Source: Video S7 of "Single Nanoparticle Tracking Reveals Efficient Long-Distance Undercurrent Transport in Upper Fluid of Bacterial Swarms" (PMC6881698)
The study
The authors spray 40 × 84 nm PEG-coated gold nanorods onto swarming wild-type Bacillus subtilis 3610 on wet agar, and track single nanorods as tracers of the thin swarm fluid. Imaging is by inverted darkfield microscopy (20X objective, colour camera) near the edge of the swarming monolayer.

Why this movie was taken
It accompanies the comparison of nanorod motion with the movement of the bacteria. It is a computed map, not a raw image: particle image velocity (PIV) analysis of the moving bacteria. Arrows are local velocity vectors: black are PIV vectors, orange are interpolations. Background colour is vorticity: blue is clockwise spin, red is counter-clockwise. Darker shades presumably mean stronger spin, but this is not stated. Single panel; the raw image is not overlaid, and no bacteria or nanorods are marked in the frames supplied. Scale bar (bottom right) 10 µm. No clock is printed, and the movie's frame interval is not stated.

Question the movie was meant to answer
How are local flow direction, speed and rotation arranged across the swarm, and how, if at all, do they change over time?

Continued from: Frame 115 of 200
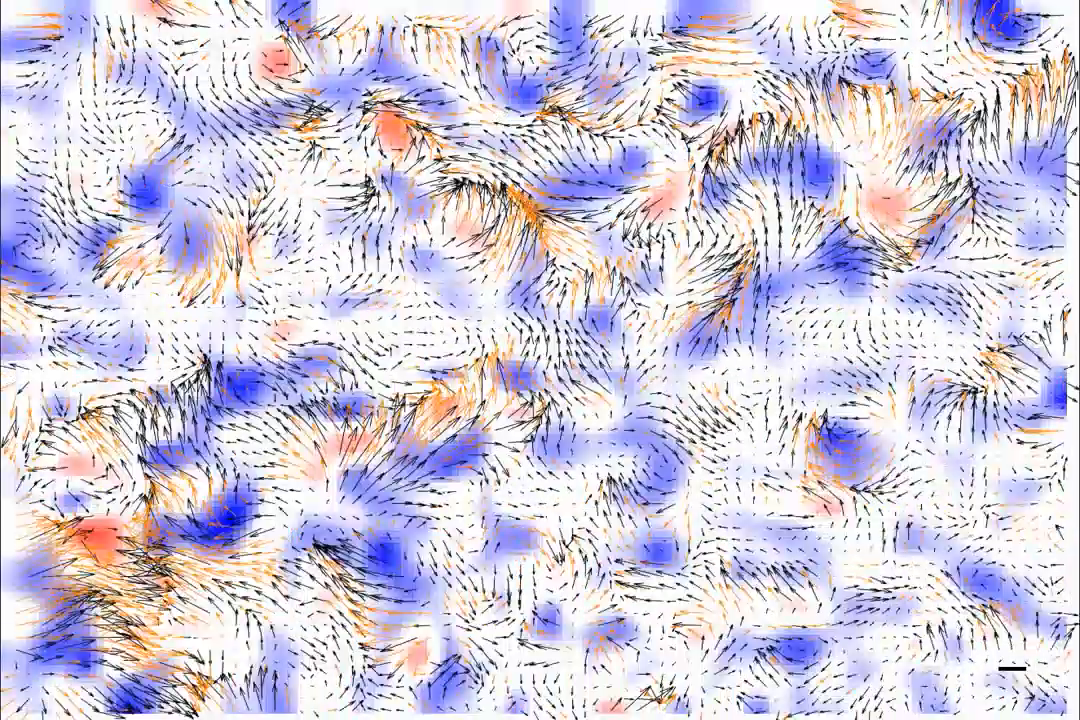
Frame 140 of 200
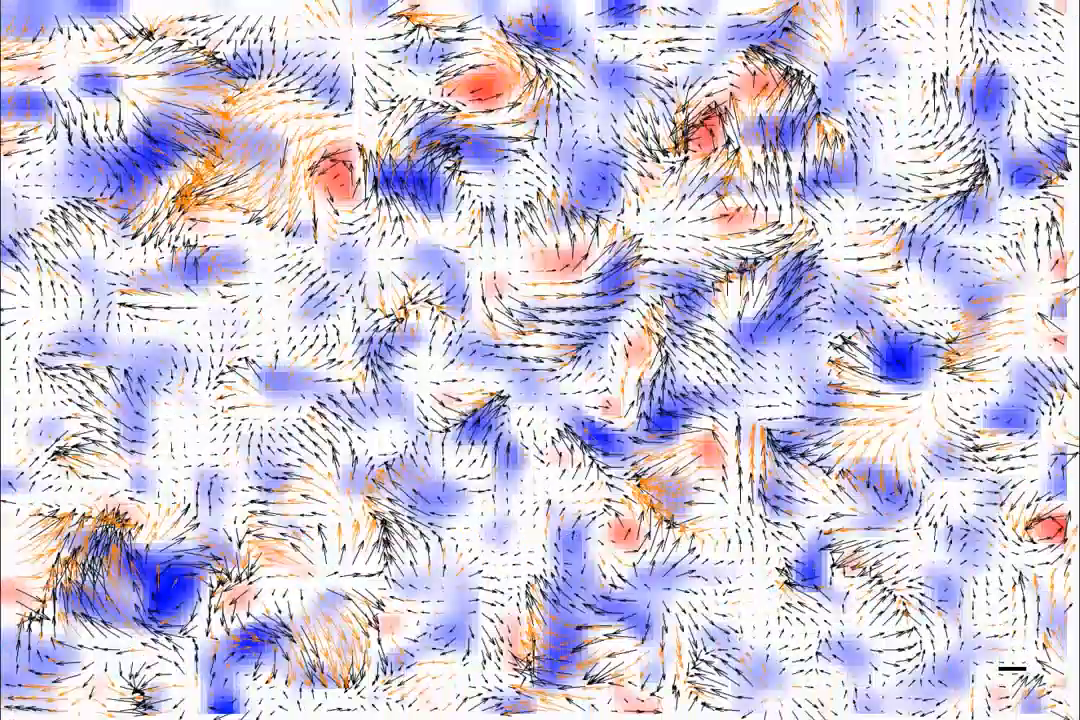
The swarm's cells lose and rebuild fast groups in the same neighbourhoods. At lower left, the remnants of the arc first spread into a broad upward group, then largely quiet down, before new fast motion returns and ends as a vigorous group beside a compact clockwise whirl. Because of that lull, reassembly from local cells or newly arrived rafts is likelier than one surviving raft. Upper right of centre, cells stay active more continuously, though headings and spins keep changing.

Near the centre, a curved stream with a long clockwise band appears late. It soon gives way to a rightward-running stream with counter-clockwise rotation above and weaker clockwise rotation below, as shear predicts; these may be one remodelled stream.

Upper-left cells also accelerate late, running down the field with clockwise spin on the left and counter-clockwise on the right, as shear predicts, though interpolation is heavy. This stream goes against the field's weak lean, which continues, with about 63% of the longer vectors still pointing partly up. Sustained flagellar thrust probably maintains the turnover.

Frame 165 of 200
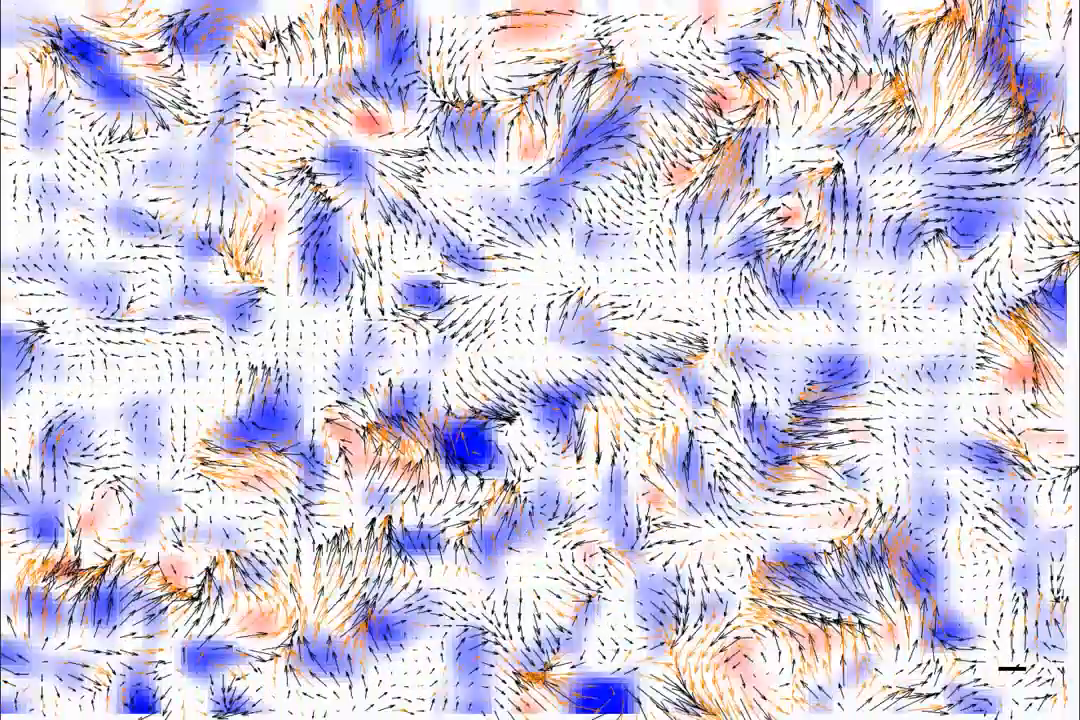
The swarm's cells shift their fastest collective motion along the upper field. The upper-left group first stays near its original place, then strong motion appears progressively nearer the centre before weakening, leaving slower cells behind it. A raft may have travelled, or moving cells may have recruited neighbours ahead while order failed behind. Changing headings and heavy interpolation do not let me choose between them.

The rightward central stream and the compact whirls at lower left and right are lost early. Fast motion recurs at lower left without the same whirl, again suggesting local rebuilding rather than one surviving structure.

Late on, cells form a strong fan-like group at upper right and another at lower right. The latter has clockwise rotation above a broad, weak counter-clockwise swirl, as shear around a leftward stream could produce. A new compact clockwise whirl also appears just left of centre. Turnover shows no clear slowing, consistent with sustained flagellar drive.

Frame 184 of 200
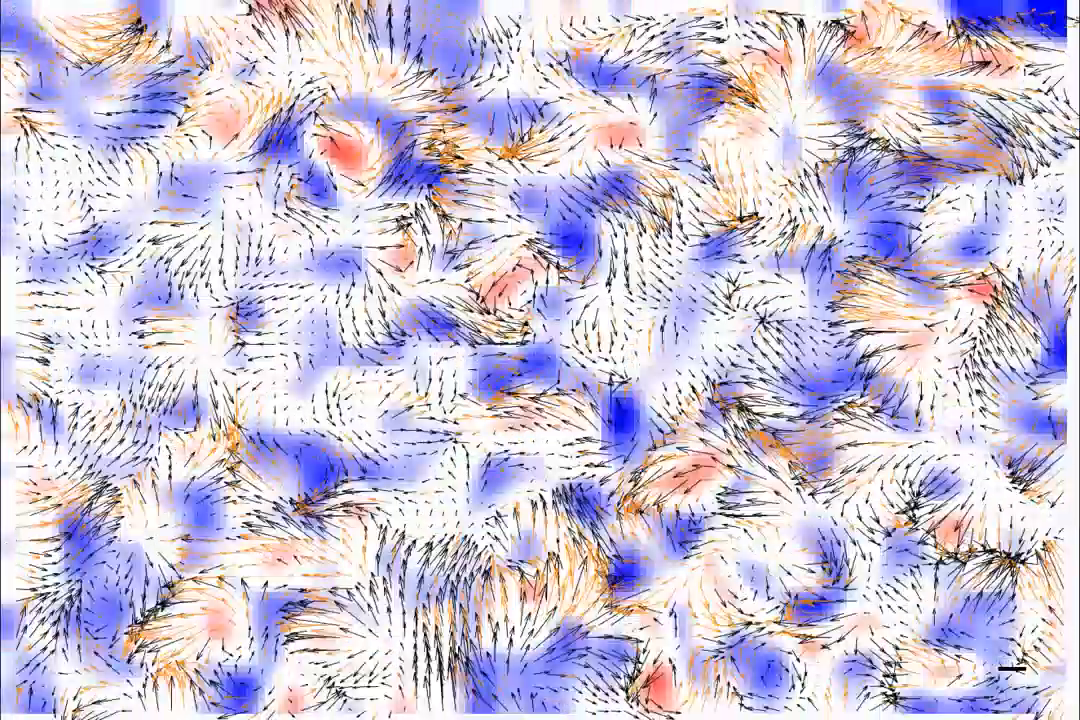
The swarm's cells recover fast collective motion on the right side after a clear lull. The fan at lower right and the compact whirl left of centre are soon lost. The upper-right fan lasts longer: cells there keep streaming up the field through several changes of outline before losing speed, and only then are cells at right and upper right mostly slow together. Fast motion returns to the upper right, while a group near the right edge spreads into a broad leftward stream, with a clockwise band above it as shear predicts. By the end that stream is fragmenting, while another leftward group with the same upper clockwise flank stands just above. Local realignment, or rafts arriving from beyond the edge, could each explain this recovery.

Below centre, cells now form a broad upward group, clockwise on its right; many of its parallel vectors are directly measured, so it is probably real. At upper left, a counter-clockwise core appears late among clockwise patches.

Near some fast groups, vectors appear to meet at or spread from points. Cells may be packing, thinning or leaving the imaged layer, but interpolation or PIV mismatch is equally possible. Overall activity shows no decline.

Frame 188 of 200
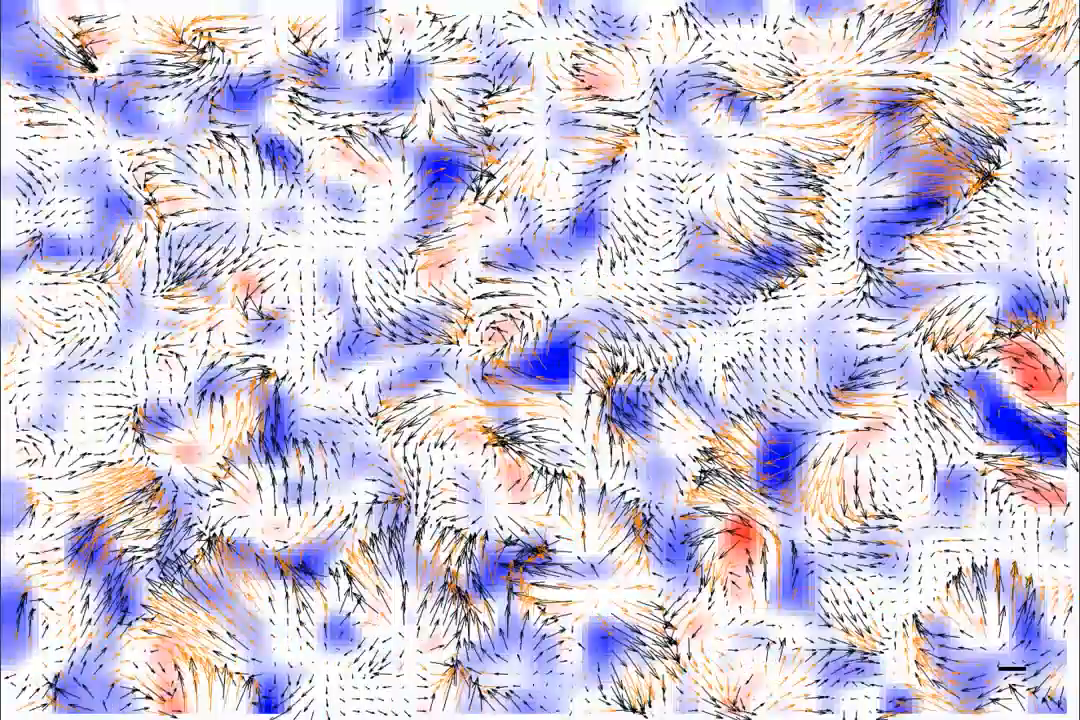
The swarm's cells take apart the leftward stream on the right while clockwise rotation keeps recurring beside it. That stream shrinks at once and a weaker leftward group follows. Clockwise spin along its upper border tightens into a compact whirl, then stretches into a band between fast rightward cells above and leftward cells below. Opposing streams on either side could keep shearing the same patch as individual rafts break up and reform, but patches in successive frames may not be one structure.

Just to the left, cells now form a rightward group with an abrupt curved front and clockwise rotation below, as shear predicts. Many of its vectors are directly measured.

The upward group below centre narrows, then fragments, and the upper-left counter-clockwise core is gone almost immediately. Points where vectors met or spread are not held from frame to frame either, which makes sustained packing or thinning of cells less likely than momentary collisions or PIV mismatch. Fast groups elsewhere show no general slowing.

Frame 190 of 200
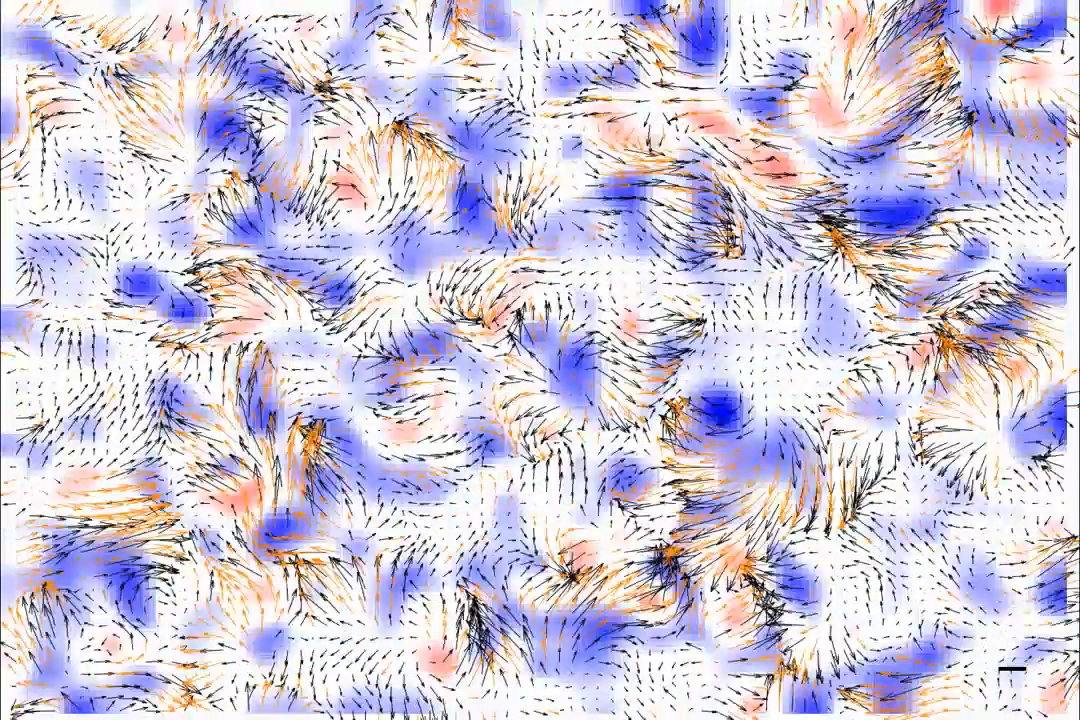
The swarm's cells keep shearing one patch clockwise at upper right while the streams around it are rebuilt. The band there tightens into a compact whirl, then flattens again between right-moving cells above and left-moving cells below. Its recurrence strengthens the idea that opposing streams maintain local spin, although successive patches still need not be one whirl.

Just to the left, the curved rightward front collapses at once. Cells then form a new fast stream down and to the right, counter-clockwise above and clockwise below as shear predicts. It runs into left-moving cells; such collisions probably jam or redirect rafts, but interpolated vectors blur the meeting point.

Below and left of that region, another clockwise patch recurs nearby and ends as a compact whirl, with a broad group curving around its lower side. By contrast, the strong opposite-spin pair at the right edge is lost immediately. Flagellar thrust evidently continues to power rapid turnover.

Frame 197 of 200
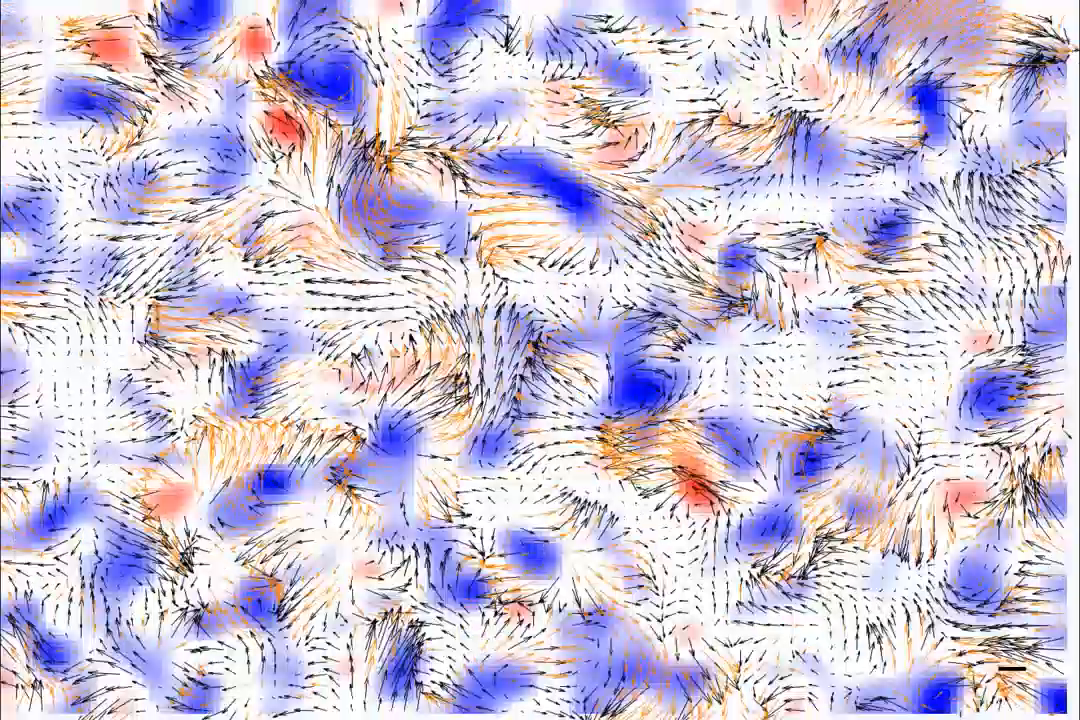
The swarm's cells keep fast motion wrapped around one slow pocket right of centre, and the pocket outlasts several of the streams bordering it. The compact whirl from the last note gives way to clockwise bands along the pocket's left and lower sides. They later appear on the right too, then gather into a strong lower-left whirl that breaks up by the end. Shear between moving and nearly stalled cells suits this placement. The pocket is not sealed: late on, cells inside pick up speed and briefly move fast, before a slow patch stands there again. That suggests they were jammed or mismatched in heading and not immobile; the map cannot tell which, or whether new cells moved in.

To the pocket's right, a counter-clockwise whirl holds its place for several frames before vanishing, so brief persistence is not exclusive to clockwise spin. The upper-right clockwise patch fades and its position becomes less consistent, weakening the case for sustained opposing streams there.

Upper-left cells now carry closely packed opposite spins, and nearer centre a long clockwise band borders a fast, heavily interpolated stream. Flagellar drive shows no sign of failing.

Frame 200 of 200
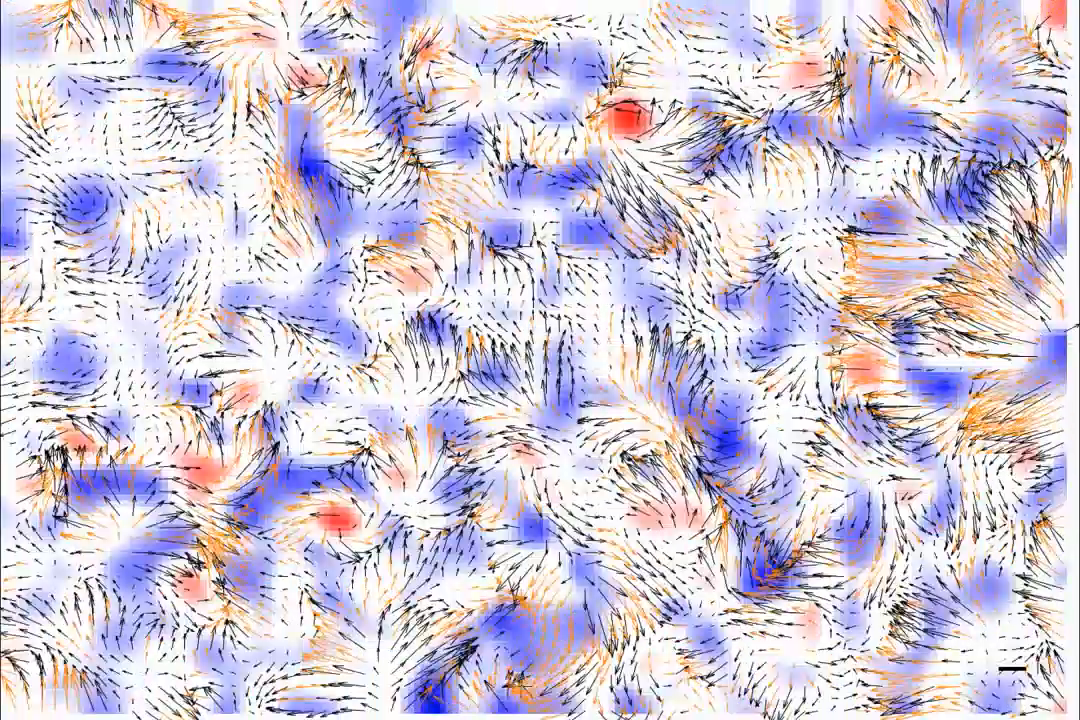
The swarm's cells end as they began, in vigorous local motion with no shared heading beyond a weak lean up and left. Right of centre, the slow pocket loses its clear surrounding ring. Cells beside it form an up-and-leftward stream whose clockwise right flank survives into the last frame, while counter-clockwise rotation beside its lower left weakens. Shear predicts that pair. Farther right, cells form a broad, apparently leftward group with an abrupt front, but heavy interpolation leaves its speed and front uncertain.

The long clockwise band near upper centre is lost at once, and strong patches that follow soon weaken or reshape. Central cells slow, then gather into moderate upward motion with many directly measured vectors, so that recovery is probably real.

Across the movie, rafts and whirls turn over without clear overall slowing, probably because flagellar thrust keeps rebuilding alignment that collisions destroy. Clockwise shading predominates to the end, but the arrows turn both ways about equally throughout, so the excess is most likely an offset in the shading and gives no evidence of a handed swarm.

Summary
*Bacillus subtilis* cells swarm in a thin wet film. Flagellar thrust drives them, while contact and hydrodynamic coupling probably align neighbours into rafts that collisions break up. From frame 1 to frame 200 the cells stream in groups tens of micrometres across, beside nearly stalled areas. No heading spans the field, but there is a weak, steady lean: about 60% of the longer vectors point partly up the field and 58% partly left.

By frame 26 nearly every starting structure has been replaced, and by frame 44 quiet areas at right are moving faster. Even adjacent frames share little of their spin pattern (correlation about 0.16), and almost none remains after ten frames. A few structures last longer. An upward stream recurs right of centre while cells below centre stream left and up (69–76), and a clockwise whirl can be followed until it splits (76–82). At lower left, cells build an arc spanning roughly 100 µm, then lose it (92–115), and fast groups reform there after a lull (115–140). An upper-right fan keeps reshaping until about frame 171, goes slow, and fast motion returns there by 179. A slow pocket outlasts several bordering streams before cells in it briefly speed up (190–197). Activity shows no overall decline. With no frame interval, these lifetimes cannot be converted to seconds.

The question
The movie answers this partly. Spatial arrangement is clear: bacterial direction, speed and rotation are all patchy (frames 1, 60, 92, 184, 200), and spin stays alike only over roughly 15 µm. Many streams carry opposite spins on their two flanks, as shear predicts, for instance the upward streams at lower left in frame 82 and at centre in frame 92, but one flank is often weak or missing. Change over time is also clear: patterns are rebuilt continually, with no lasting order beyond the weak lean, and no slowing. The two spins are balanced in the arrows, although the shading suggests a clockwise excess. Absolute speeds and lifetimes in seconds remain unresolved, because there is no velocity scale or frame interval and many fast vectors are interpolated. The map shows bacterial motion only, so it cannot tell us whether the film's fluid moves likewise.

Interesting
1. Clockwise shading predominates throughout, but probably not because cells turn that way. Arrows turn clockwise and counter-clockwise over about 20% of the field each, and about a quarter of nearly still positions are shaded clockwise, so the shading's zero is probably offset. I am fairly confident, with the limit that arrows had to be read from the drawn map. Recalculating vorticity from raw vectors and mirror-flipped images would settle it.

2. The up-and-left lean persists through all the turnover. Cells may be advancing toward the swarm edge, or the film or stage may drift; the edge direction is not given. I am confident of the lean and unsure of its cause. Comparing it with the edge direction and with fixed marks on the agar would test this.

3. Fast motion recurs in the same neighbourhoods after individual streams fail (lower left 92–140). Where cells are fast stays alike longer than where they head (correlations about 0.10 and 0.05 after ten frames), and speed maps from the two halves of the movie still agree weakly (0.29). Local crowding or film depth might favour realignment; uneven image quality could also make PIV vectors longer in some places. Mapping cell density and film thickness alongside speed would test it.

